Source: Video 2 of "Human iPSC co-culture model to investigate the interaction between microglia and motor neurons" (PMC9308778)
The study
The authors differentiate human induced pluripotent stem cells (iPSCs) into spinal motor neurons and into microglia, grow the two together in one dish, and test the identity and function of each cell type in co-culture.

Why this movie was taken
It is part of the functional tests of co-cultured microglia, with no inflammatory stimulation described. Microglia come from a healthy-donor iPSC line that constantly expresses RFP (shown red-orange); motor neurons come from a healthy control line and carry no fluorescent label, so they are seen only in brightfield (grey). pHrodo Green zymosan (yeast) particles were added just before imaging; their dye is designed to fluoresce green in acidic surroundings, such as lysosomes after uptake. Spinning disc confocal, 20x objective, one field stitched from 3 x 3 tiles (seams visible), one image every 5 min for 2 h. No clock or scale bar is visible in the first and last frames.

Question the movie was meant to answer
Do microglia co-cultured with motor neurons take up the particles, and if so, where and when does green signal appear?

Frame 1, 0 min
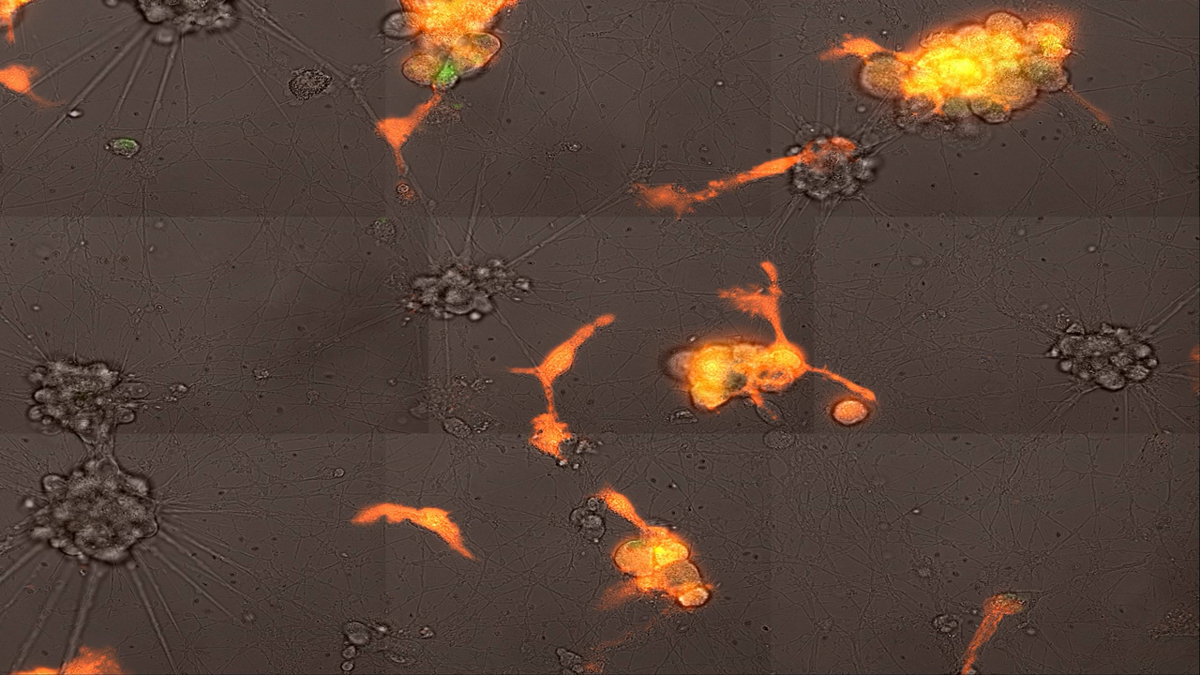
This dish pairs two human iPSC-derived cell types. The motor neurons have gathered their cell bodies into unlabelled clumps and sent out thick neurite bundles, joined by a fine neurite mesh across the substrate. The RFP-expressing microglia live on that mesh in two forms: single, elongated or few-branched cells, some touching neuronal clumps or debris, and tight clusters of rounded cells, a few of which extend processes.

Microglia are the brain's resident phagocytes. In other work, they recognise yeast wall sugars through receptors such as Dectin-1, wrap actin-driven membrane around the particle, and acidify the phagosome as it fuses with lysosomes. pHrodo reports that last step, so new signal inside RFP cells would indicate both uptake and acidification, whereas bound particles should stay dim.

At the start, the single microglia show RFP but no distinct pHrodo spots, so little cargo has visibly reached acidic compartments there. The small dark specks over the neurites may be free zymosan. Some clusters already carry signal overlapping RFP, and a patch marks the edge of one; this could be early uptake, autofluorescence or out-of-focus light from stacked cells. An isolated RFP-negative body also glows faintly, perhaps a dying cell, so signal alone does not prove microglial uptake.

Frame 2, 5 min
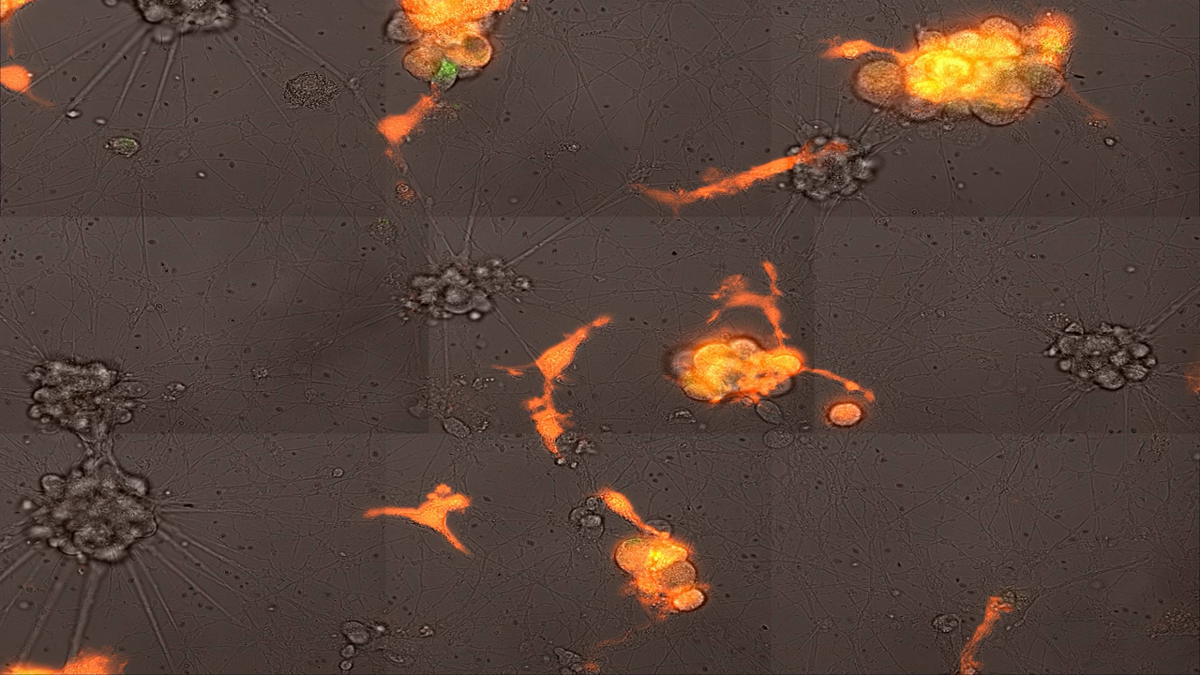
The single microglia are remodelling their surfaces within minutes, while the motor neuron clumps and neurite bundles stay put. The cell near the smallest microglial cluster has gone from a bent, elongated form to a three-armed one, pushing out a broad arm tipped with rounded lobes. In the branched cell at the centre, the ruffled lower end has stretched and narrowed beside the debris, opening a small gap between its lobes. Such speed fits actin-driven protrusion, probably surveying the substrate or reaching for particles; the lobes and gap could be early phagocytic cups, but no particle is clearly seen being wrapped.

Dark specks are now more numerous across the neurite mesh, probably zymosan settling onto it, though a focus shift could add to this. The single microglia still lack distinct pHrodo spots, so any cargo they hold is not yet detectably acidified. The signal overlapping RFP in the clusters, the patch at the cluster edge and the glow of the RFP-negative body all weaken within this first interval. Acidifying cargo should brighten instead, so none of them marks new uptake, and bleaching autofluorescence becomes more likely.

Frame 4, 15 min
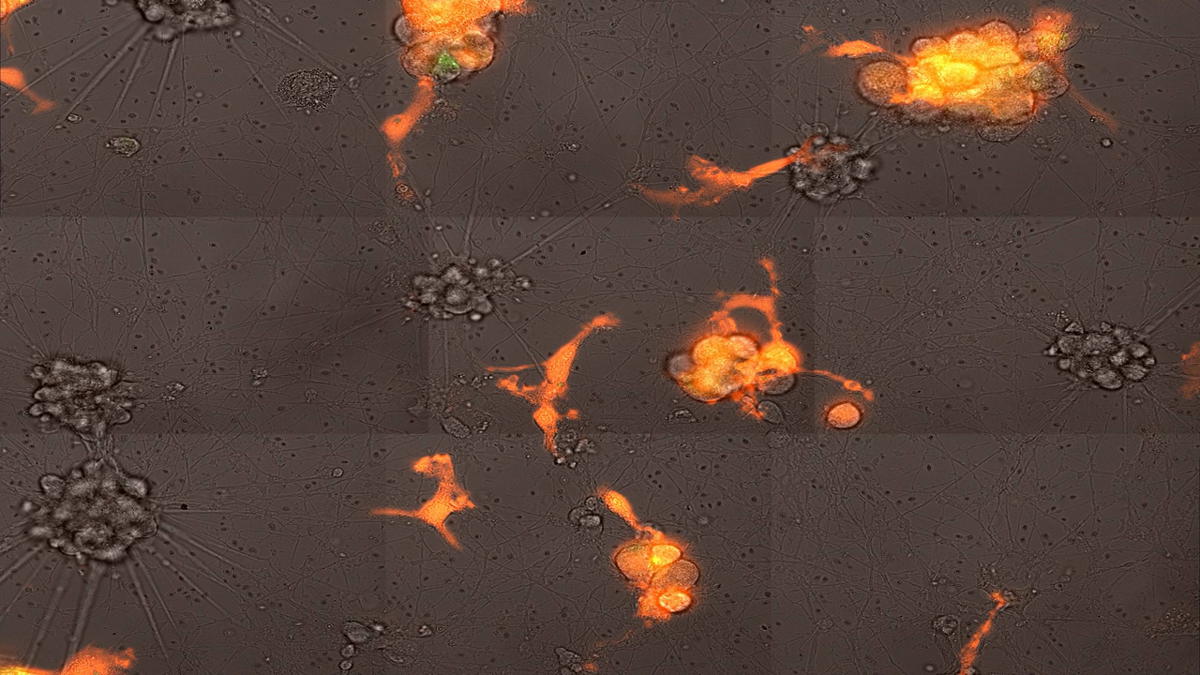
The microglia are probably engulfing their first particles. By 15 min, small holes in the RFP, about the size of the settled specks, have opened in the cell below the upper cluster, the cell anchored on a motor neuron clump and the process reaching from the middle cluster toward the rounded cell, and a ringed vacuole has formed in the central branched cell. A phagosome displaces RFP-filled cytoplasm in this way, though a particle indenting the cell from outside could look similar. In the neuron-anchored cell, a lobe curls into a loop at 10 min where the hole sits at 15 min, which may be the capture itself. The vacuoles are dark or, in the central cell, barely lit, so the cargo is not yet clearly acidified.

The cells reach particles by reshaping rather than migrating. The three-armed cell lengthens its lobed arm and bends the tip into a broad hook; the central cell thins and refills its upper tip and pushes a new lobed arm sideways. Such edges fit branched-actin ruffling. Specks, probably zymosan, are now several times as numerous in clear areas as at the start.

The RFP-negative body has lost most of its glow, and the cluster signal and cluster-edge patch have dimmed too. Bleaching autofluorescence explains this better than uptake does.

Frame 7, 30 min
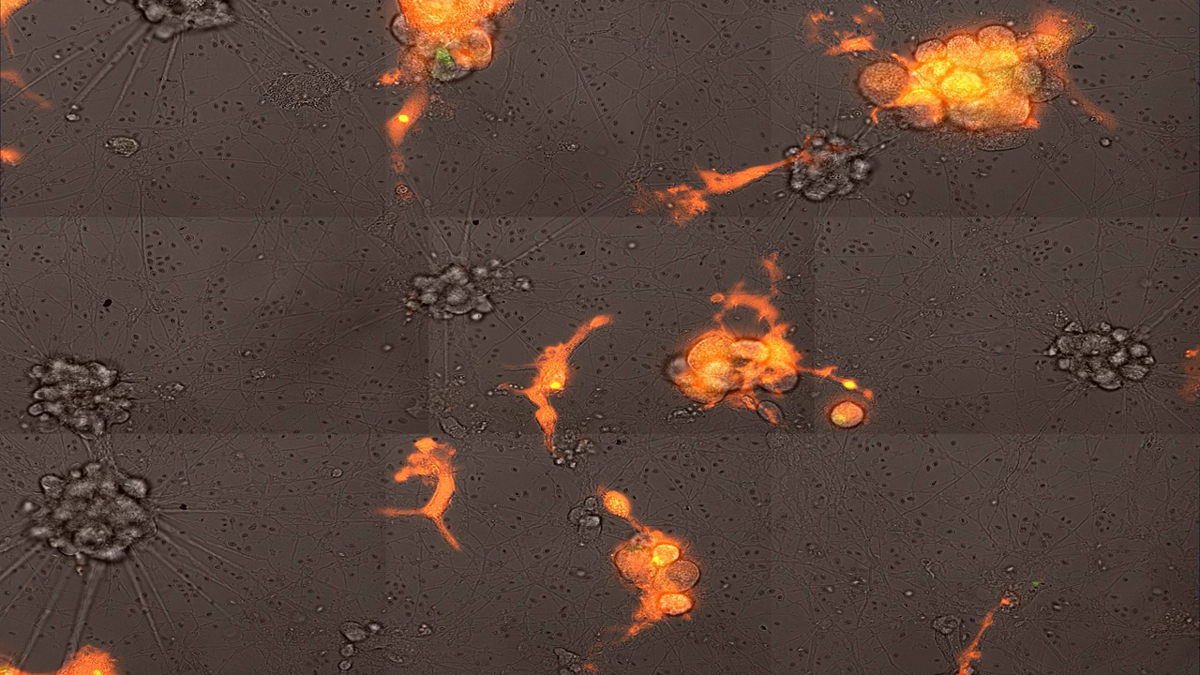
The first phagosomes now acidify. Between 15 and 20 min, the vacuoles in the central branched cell and in the cell below the upper cluster fill with pHrodo signal; the one in the process from the middle cluster follows and is clear by 25 min. Dark hole first and bright spot second, at the same place in the cell, is the order expected if engulfment precedes acidification, here by about 5 to 10 min. The central cell's spot brightens and enlarges by 30 min, probably through V-ATPase proton pumping and lysosome fusion, or because more cargo joins it. That cell also withdraws most of its lobed side arm, but the spot appeared while the arm was still out, so the retraction did not deliver this cargo.

Cells differ in timing. The vacuole in the neuron-anchored cell stays open and unlit, so holding a particle does not at once mean acidifying it. The three-armed cell folds and ruffles its broad end among plentiful specks, and by 30 min a small vacuole sits at the base of that end without clear signal.

The rounded RFP cell beside the process gains a diffuse signal on one side between 25 and 30 min, perhaps out-of-focus cargo in a thick cell. Faint signal beside the lower-right microglial tip lies outside visible RFP, so its uptake is uncertain.

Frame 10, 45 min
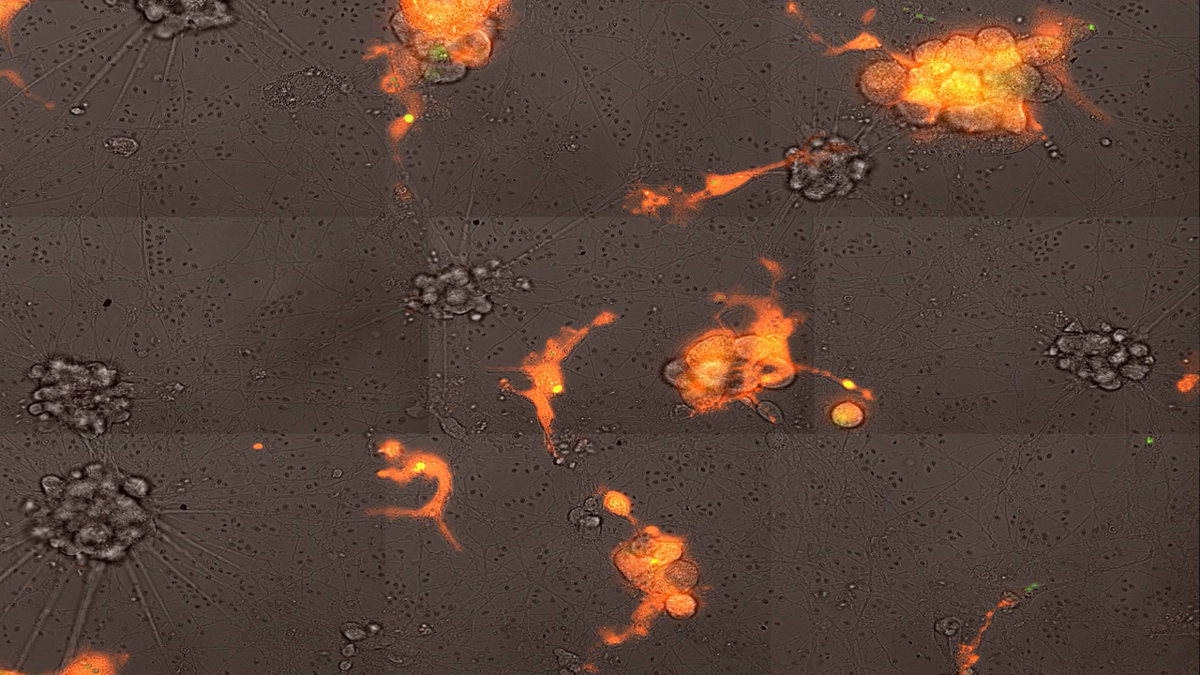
The three-armed microglial cell now joins the cells with acidified cargo: a pHrodo spot appears by 35 min at the base of its ruffling end, where a vacuole sat at 30 min, and becomes clearer by 40 to 45 min. Its earlier lack of signal was delay rather than inability. The neuron-anchored cell is slower still: the vacuole it has held since 15 min stays dark until a dim signal appears at 45 min, about 30 min later. Phagosome maturation therefore varies widely between neighbouring cells, or pHrodo crosses its detection limit at different times.

New vacuoles keep forming. A lobe at the edge of the upper cluster holds several by 40 min, one faintly lit, and the central cell has RFP-free vacuoles at the base of its upper arm by 35 min, with faint signal in one there by 45 min. Carrying cargo does not halt surface activity: the central cell raises new lobes along that arm, and the neuron-anchored cell spreads and breaks up its lacy free end.

Signal outside visible RFP also increases, beside the lower-right microglial tip, around the upper-right cluster and at one isolated point by 45 min. That point lies on a flat, granular, RFP-free cell or cell remnant, so particles may be acidified in cells that lack RFP, but uptake there is not established.

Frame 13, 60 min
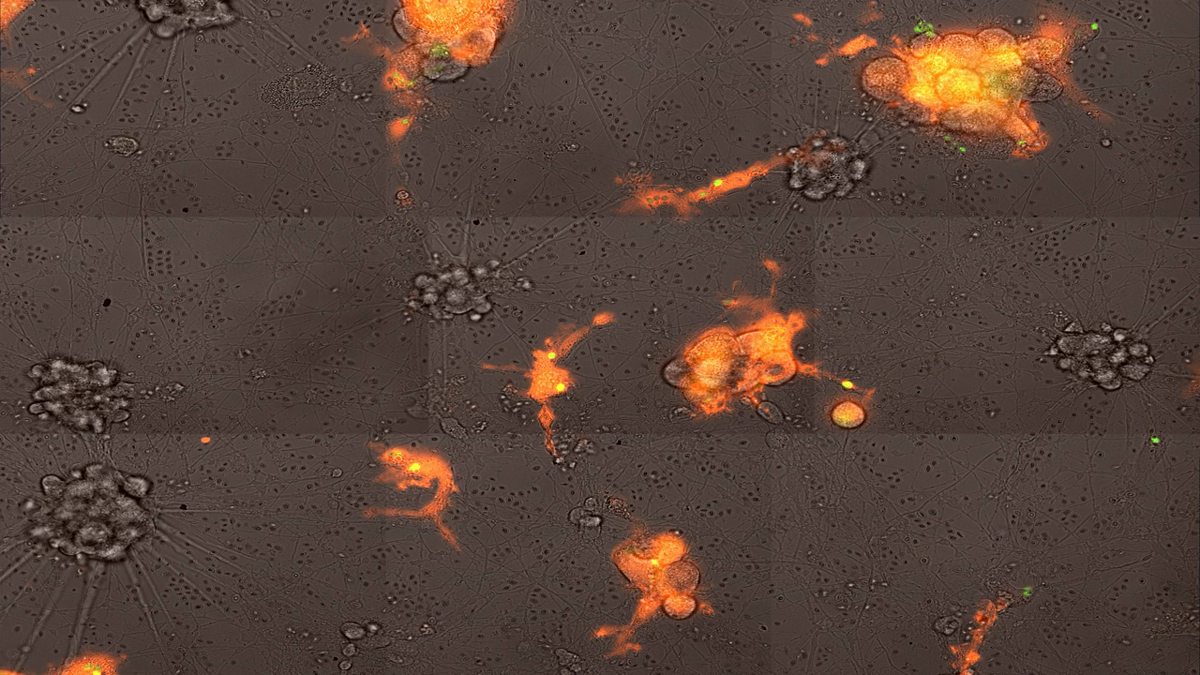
The microglia are now adding cargo to their acidic compartments. In the neuron-anchored cell, the dim body spot is clear by 50 min and brightens by 60 min. In its free end, several RFP-free vacuoles lie side by side at 50 min, mostly dark; one is lit by 55 min and all three faintly by 60 min, without leaving that end. Cargo can therefore acidify out in the arm, roughly 10 min after its vacuole becomes visible. The central cell's faint signal becomes a second bright spot at the base of its upper arm while the first persists, so one microglia can process particles in succession. The lobe at the edge of the upper cluster goes from two lit vacuoles to several, and a new RFP-rich lobe low on the upper-right cluster shows signal from 50 min.

The spot in the cell below the upper cluster flickers: sharply dimmer at 50 min, bright again at 55, dimmer at 60. Such swings fit movement through the focal plane better than changing acidity.

The rounded cell tethered to the lowest cluster abruptly loses its RFP between 55 and 60 min, leaving a granular remnant in place. This suggests membrane rupture and leakage of cytosolic RFP, hence death; no distinct pHrodo spot preceded it, so particle overload is unsupported.

Signal outside clear RFP grows around the upper-right cluster, partly over a flattened, granular, RFP-poor cell at its lower edge.

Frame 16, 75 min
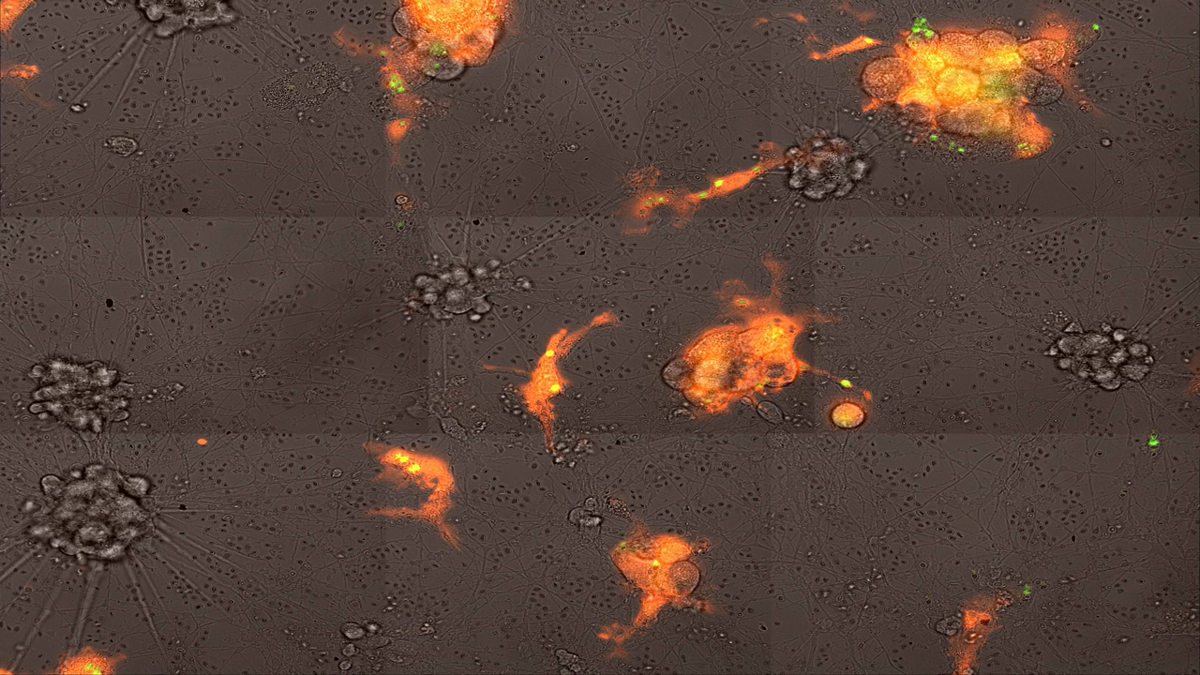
The microglia are now loading up, with several cells carrying more than one acidified phagosome. The three-armed cell adds spots in its broad end, each beside a ringed vacuole. The neuron-anchored cell keeps its bright body spot while the row of vacuoles in its free end brightens in place, and another spot appears toward its attachment to the neurons from 65 min. The lobe at the edge of the upper cluster is now packed with bright spots. The single cell below it keeps one spot, bright at 65 and 70 min and dim again at 75 min, probably through focus.

Clustered microglia feed too: spots within RFP multiply in the lower lobe of the upper-right cluster, and appear in the elongated cell tethered beside that cluster from 65 min, in the base of the middle cluster's upper arm, and at the edge of the lowest cluster from 70 min. The central cell keeps both spots while drawing out into a slimmer form, so older phagosomes stay acidic through reshaping.

A rounded cell on the lowest cluster vanishes between 65 and 70 min, leaving granular debris and RFP fragments. This favours rupture, though detachment is not excluded.

Around the upper-right cluster, signal outside clear RFP brightens into discrete spots. Those at its lower edge sit within a flattened, granular cell with little RFP, which makes uptake by RFP-poor cells plausible but unproven; the isolated site also brightens.

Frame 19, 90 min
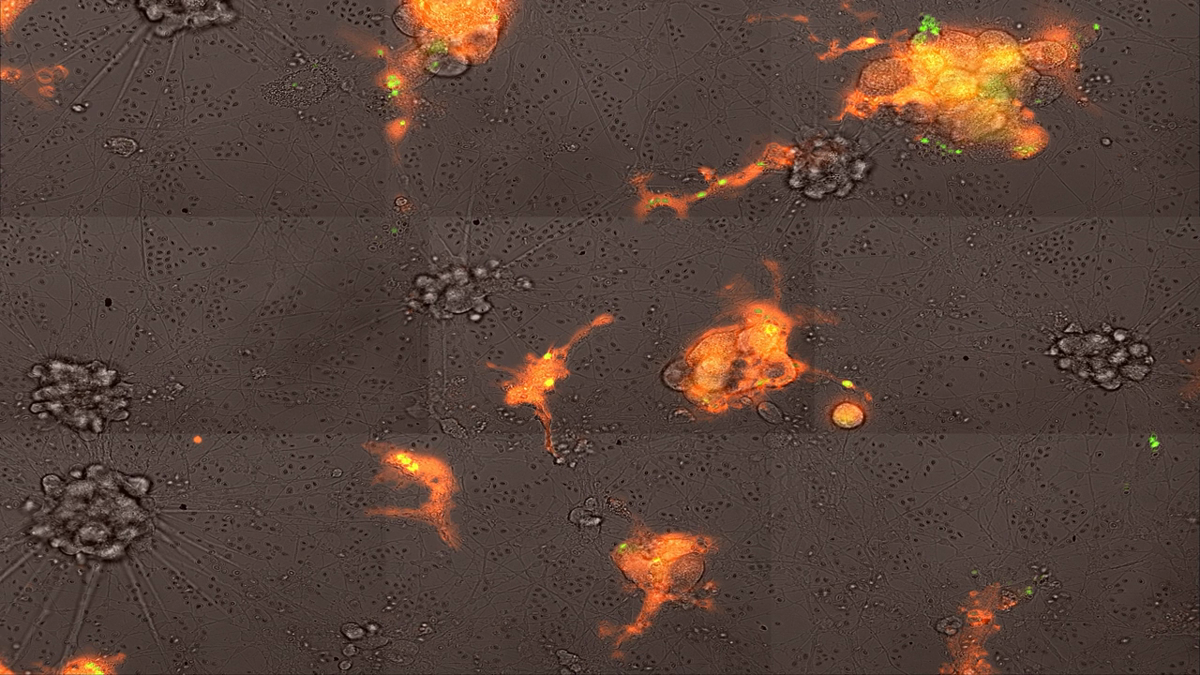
The microglia keep feeding machinery and earlier cargo running together: they reshape their edges while established pHrodo-positive phagosomes stay acidic. In the upper arm of the middle cluster, one small spot moves stepwise toward the cluster body as the surrounding lobe thins. This is the clearest inward cargo movement so far, either dynein-driven transport along microtubules, as known in other phagocytes, or passive carriage by arm retraction. The bright spot in the process toward the rounded cell barely moves, so transport is not uniform.

The central cell spreads broad lobes over granular debris at one side while its two phagosomes stay near its opposite edge, showing that its surface reshapes faster than its cargo moves. The neuron-anchored cell pushes a new ruffled lobe from its attached end against the motor neuron clump, which shows no obvious disruption. The upper-right cluster also starts an arm toward that clump, with dark vacuoles already in it.

The lower-right microglia has now probably engulfed particles of its own: RFP-ringed vacuoles gather in its body by 80 to 85 min and hold a trace of signal by 90 min. Its lacy front also nears the pHrodo signal outside its RFP, but that signal came earlier, so this advance did not cause it.

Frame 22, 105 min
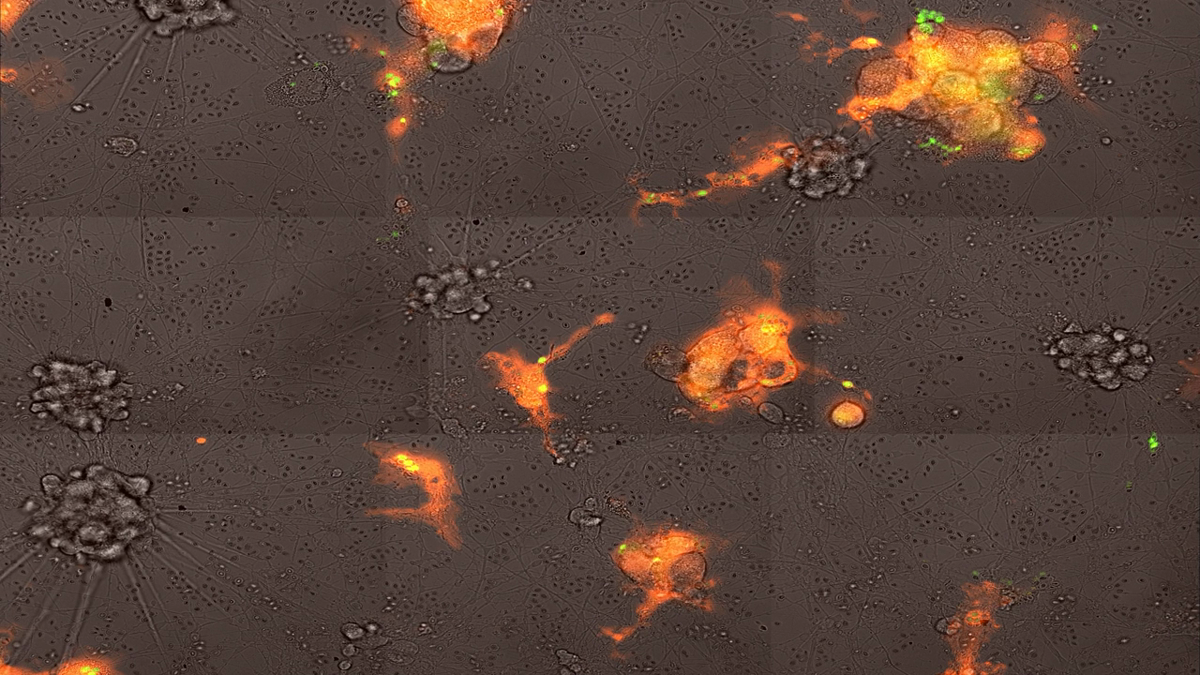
More microglia bring cargo to acidity while others mainly redistribute cytoplasm around established phagosomes. In the lower-right microglia, three neighbouring vacuoles ringed by RFP become faintly lit by 95 min and clearer by 105 min. This is the first acidified cargo within that cell's own RFP, and it is separate from the signal beyond its front, which fades. The arm that the upper-right cluster sends toward the motor neuron clump also gains signal in its vacuoles from 95 to 100 min.

The central cell thins its upper arm by 95 min, refills it by 100 min, and merges its side lobes into a broad, smoother sheet. Both bright spots stay at the opposite edge, probably held in the thicker cell body while thin actin-rich membrane explores. The neuron-anchored cell narrows its free end and widens near the motor neuron clump. One of its two bright midsection spots is lost by 95 min, through defocus, movement or real loss, while the other stays and dimmer ones appear in the body.

At the neuron-facing edge of the middle cluster, a smooth, RFP-poor cell turns granular between 95 and 100 min, with debris beside it. Rupture is likely, but its identity and cause are unknown.

Beside the upper-right cluster, signal outside clear RFP persists and looks denser.

